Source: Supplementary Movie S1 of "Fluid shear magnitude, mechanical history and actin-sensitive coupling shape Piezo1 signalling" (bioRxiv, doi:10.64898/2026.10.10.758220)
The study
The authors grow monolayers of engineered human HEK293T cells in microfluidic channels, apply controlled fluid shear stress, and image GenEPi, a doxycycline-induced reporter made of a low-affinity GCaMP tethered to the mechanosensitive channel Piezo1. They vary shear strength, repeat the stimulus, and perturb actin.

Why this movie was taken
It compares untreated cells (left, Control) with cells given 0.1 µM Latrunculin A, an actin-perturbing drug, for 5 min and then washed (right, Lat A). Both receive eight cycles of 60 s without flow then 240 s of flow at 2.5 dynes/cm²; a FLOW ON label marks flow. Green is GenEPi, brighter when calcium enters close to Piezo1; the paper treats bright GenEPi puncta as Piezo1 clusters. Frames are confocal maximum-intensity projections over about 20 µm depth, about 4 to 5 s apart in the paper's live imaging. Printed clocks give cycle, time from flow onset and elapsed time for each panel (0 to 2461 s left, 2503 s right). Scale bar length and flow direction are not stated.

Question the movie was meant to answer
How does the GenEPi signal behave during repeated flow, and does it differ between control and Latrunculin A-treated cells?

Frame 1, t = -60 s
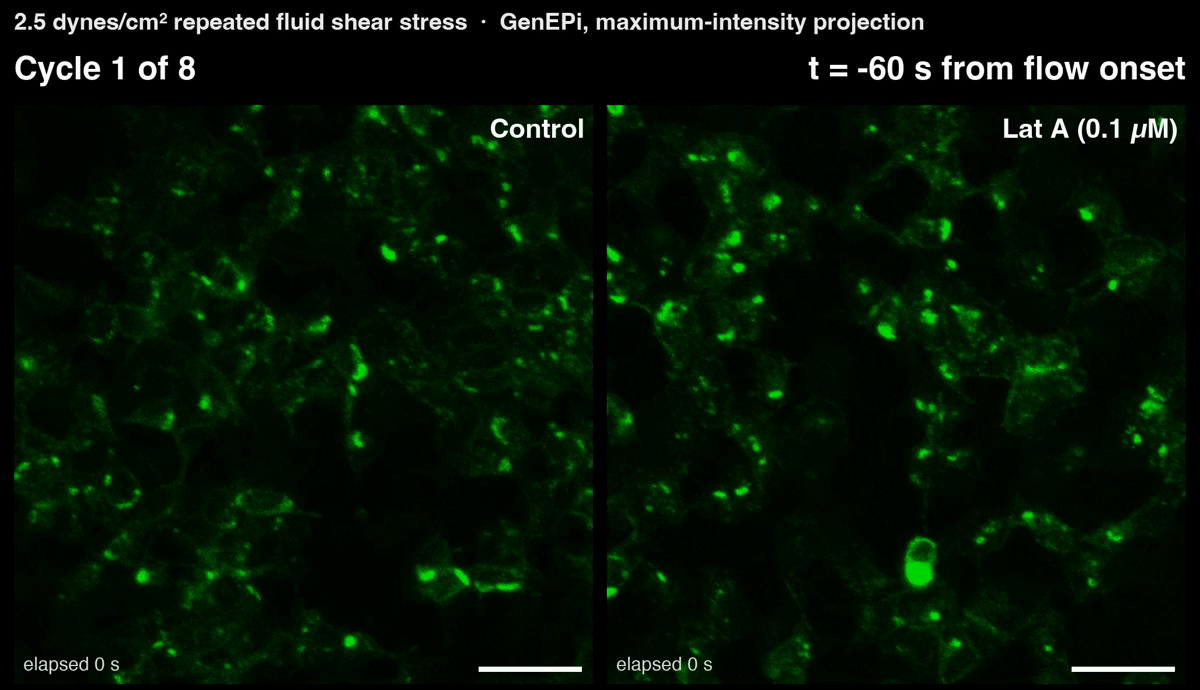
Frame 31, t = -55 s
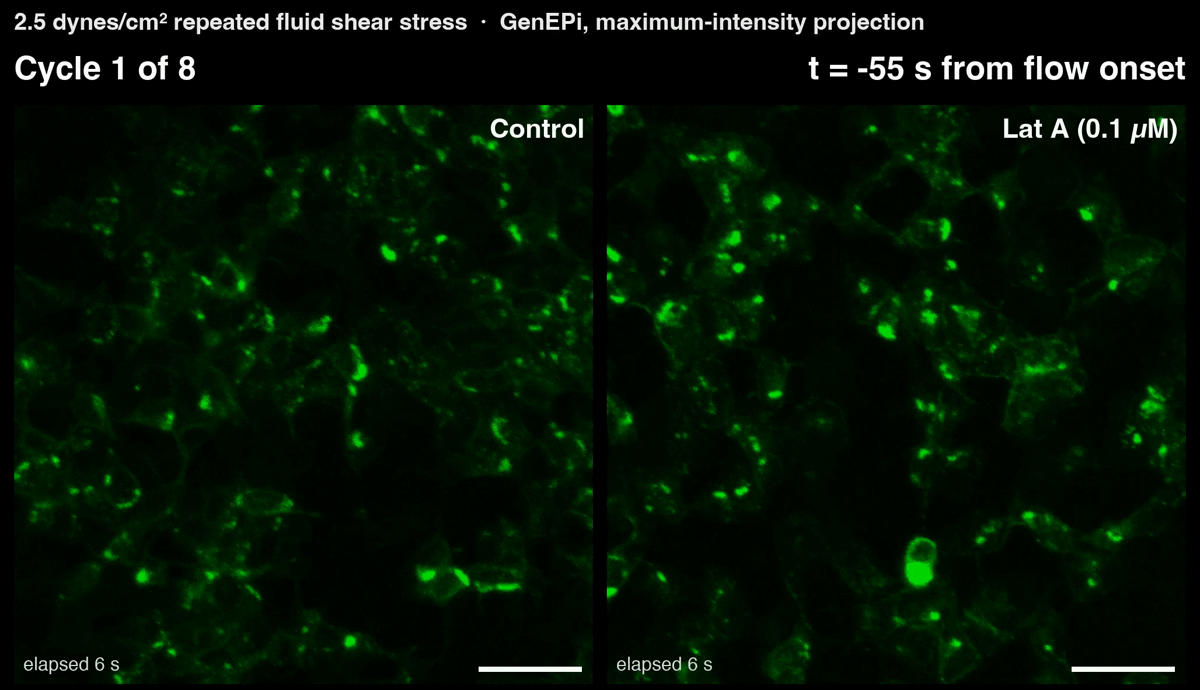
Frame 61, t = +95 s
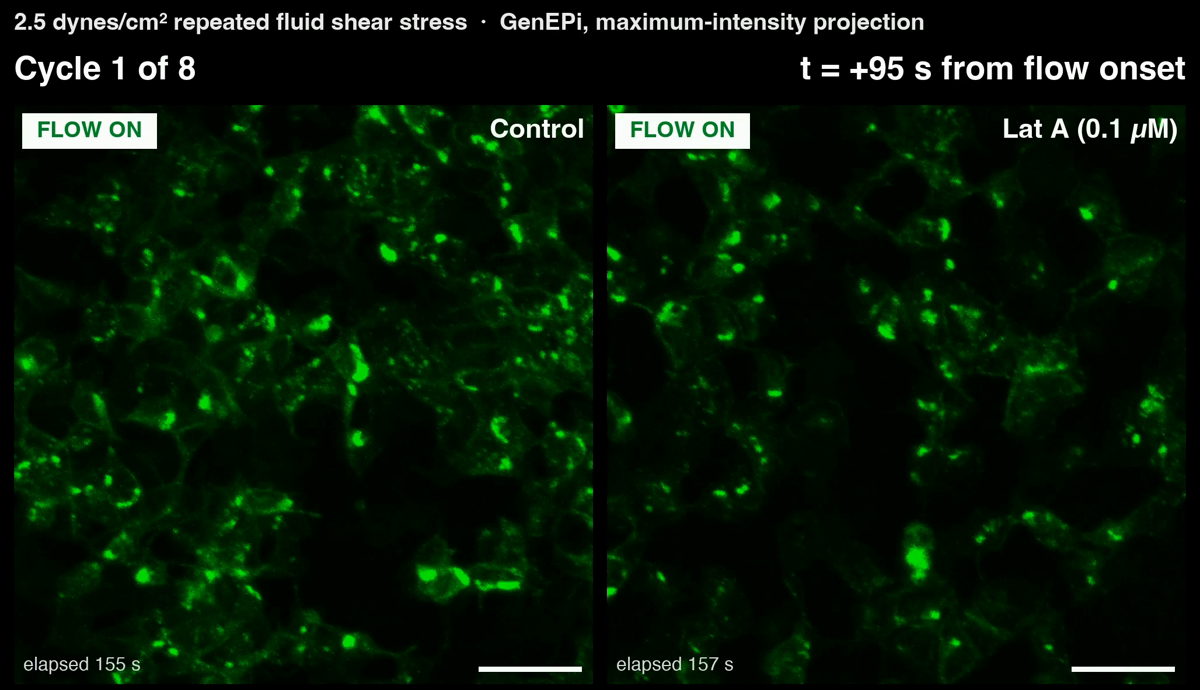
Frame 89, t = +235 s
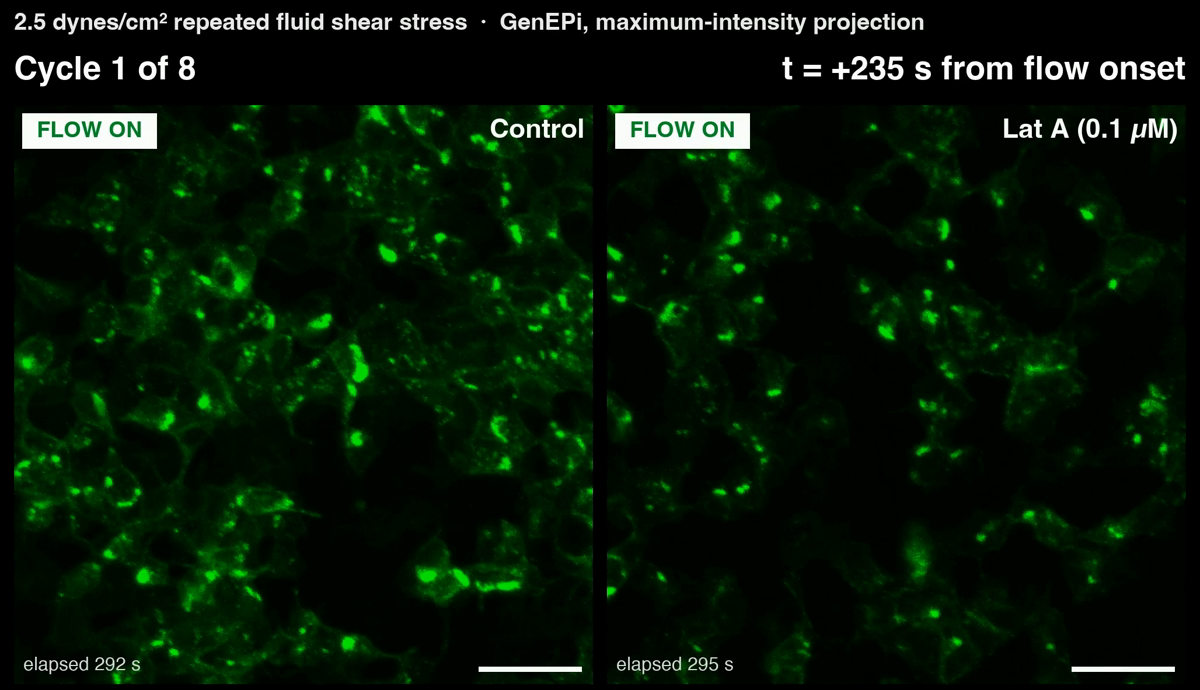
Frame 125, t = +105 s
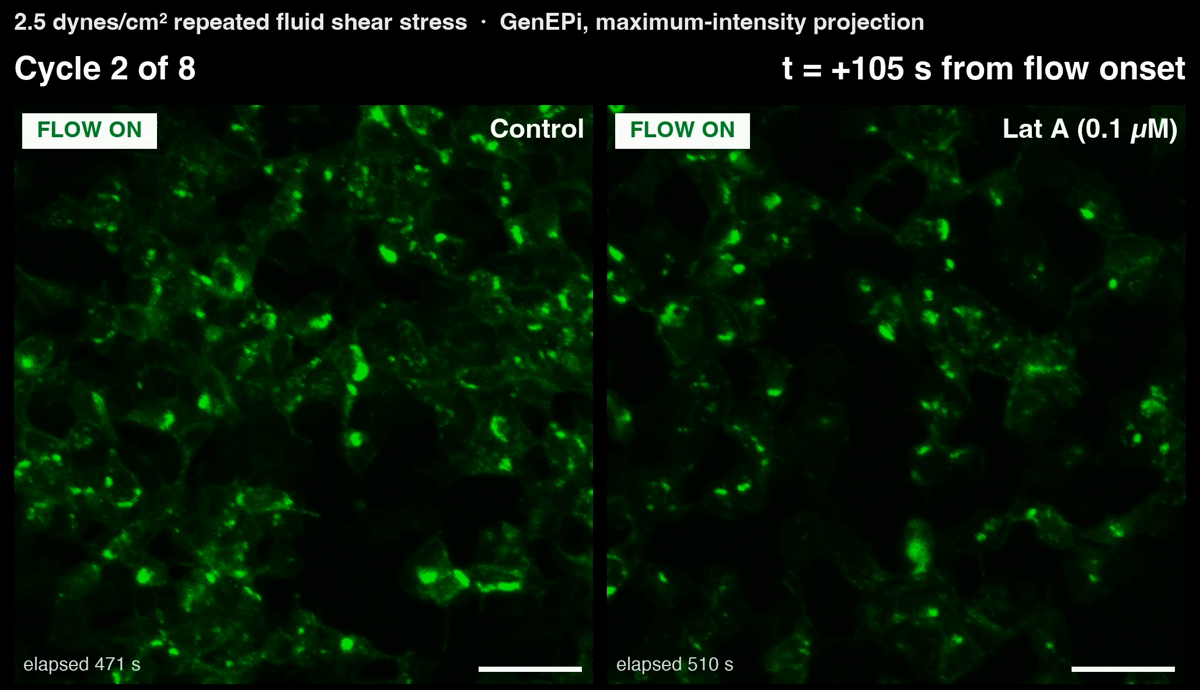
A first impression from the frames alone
Brief low-dose Latrunculin coincides with complete absence of a visible first response. Seen: control puncta brighten by nearly half within 15 s of the first flow, while treated patches lose 3 to 4% and keep fading. No treated cell shows a clear rise at any of eight onsets, although the patches and membrane outlines stay in place without obvious collapse. Known: actin disruption reduces indentation-evoked Piezo1 currents but can sensitize channels in membrane patches. Inference: the cortex may be needed to pass shear to the channel, and the effect outlasts washout. The treated cells start with larger, brighter, rounder patches. They could therefore have started already activated and desensitized, in a state the control reaches only later.

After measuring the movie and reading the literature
Latrunculin-treated cells fail to brighten under flow
In this movie none of 57 bright Piezo1-reporter spots in cells briefly given a low dose of an actin drug lights up at the first flow, against 78 of 78 in untreated cells, which the source paper already reports; the treated spots instead dim by about 4% whenever flow starts, which its text does not say.

The first reader saw a control monolayer light up at the first flow while a Latrunculin A-treated one did not. The pixels agree. Control puncta gain 47% and 78 of 78 exceed sham changes; treated puncta lose 4.9% and 0 of 57 do. Over eight onsets the treated puncta above the sham limit stay at chance, 0 to 2 of 57. This is one field per condition, and the vehicle-only and before/after recordings that would tie it to the drug do not exist here.

Two details change. The steady fade is not caused by flow, since both panels already lose 5 to 6% per minute before it. Treated patches are somewhat larger and brighter, but not rounder.

The interpretation is partly supported. Lost force transmission is favoured because, in the paper, peak Yoda1 responses survive and the blunting holds over three replicates. Neither tests actin in this field, bulk F-actin was not significantly reduced, and Yoda1 responses were slower at lower doses. Prior desensitisation is less likely, because dim puncta also fail, but it is not excluded.

None of this is new. It is the source paper's headline (Fig. 5B-D, Fig. 6, movie S1), and cytochalasin D had already made Piezo1-expressing HEK cells unresponsive to shear (PMC6155315).

What the first reader missed is the sign of the residual signal. All 57 treated puncta have a negative median change over the eight onsets, against 1 of 78 control puncta and 34 to 37 of 57 at sham times. In the four rests without a jump in the printed clock, 55 of 57 rise at rest and fall at the next onset; 11 of 78 control puncta do. The effect is small: at any one onset only 1 to 13 of 57 pass the sham limit. Other rests are confounded by acquisition pauses.

The paper's Fig. 5E has a similar order from cycle 3, positive before onset and sharply negative after it, which the text reads as decay after a brief activation. Fig. 5B and some onsets in Fig. 5C do show a rise at flow, so the movie does not refute the paper; it simply does not illustrate a transient activation.

Whether the dimming is calcium is untested. There is no field tilt or clear blur, but sharpness shifts by up to 2% at onset, and axial loss or a medium effect could give 4%. A calcium-insensitive tag on Piezo1 would decide it. I score the handed-in finding low because it is already reported, with some interest left for the reversed sign.

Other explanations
1. Treated cells already activated and desensitised (about 10%). For: larger, brighter patches at start. Against: equal field mean, dim classes also fail, Yoda1 peaks kept, and the late control is flat at onset whereas Lat A falls. Not excluded: panel scaling is unknown.
2. Field-specific failure or vehicle/handling effect (about 10%). For: one field, 4 px drift, one loosening round cell. Against: the round cell and the puncta both react at onset, so flow arrived; replicates agree (Fig. 5D), though without a described vehicle control.
3. Bleaching or focus loss hiding a normal response (under 5%). Against: equal pre-flow slopes, far smaller than +47%; core-to-surround ratio changes by no more than 1.4% at Lat A onsets.
For the small dimming only: (a) less Piezo1-proximal calcium under flow; (b) axial movement or focus shift: no field tilt (R2 0.0004), in-plane shift at most 0.1 px at onset, no clear blur, but sharpness does shift by up to 2% at onset and loss from the 20 µm stack is untested; (c) medium temperature or pH: untested; (d) dark recovery in imaging pauses: likely adds at off 1, 2, 4, not in the four gap-free rests, where the printed clock is continuous.

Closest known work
Nearest: PMC6155315 (opened). HEK293 line expressing human Piezo1; cytochalasin D or colchicine made cells unresponsive to fluid shear. Same: actin disruption removes the Piezo1 shear response in HEK cells. Differs: other drugs, not a Piezo1-tethered reporter, no repeated cycles.
PMC11217425 (opened): 2.5 µM Latrunculin A for 2 h suppresses aspiration-evoked calcium in HEK293T cells at higher pressures. Differs: stimulus, dose, duration.
PMC4735864 (opened): disrupting the cytoskeleton sensitises Piezo1 to membrane tension, while cytochalasin D cuts indentation currents through force transmission.
PMC10356793 (opened): the GenEPi paper; HEK293T shear response; searched passages gave no actin-drug shear test.
Left as new after these and the source paper: only the reversed sign of the small residual signal. Two searches gave no matching title or opening; those results were not opened.

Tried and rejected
Fixed-mask traces (exaggerate Lat A loss because the field drifts). Flow-off rise as pure biology at off 1, 2, 4 (clock jumps, background). Saturation hiding a response. Hidden minority of responders (at chance). Field tilt as cause of the dimming (R2 0.0004). Gross defocus; axial loss could not be tested. 'Rounder' patches. Matching this field to a trace in Fig. 5C: not possible.

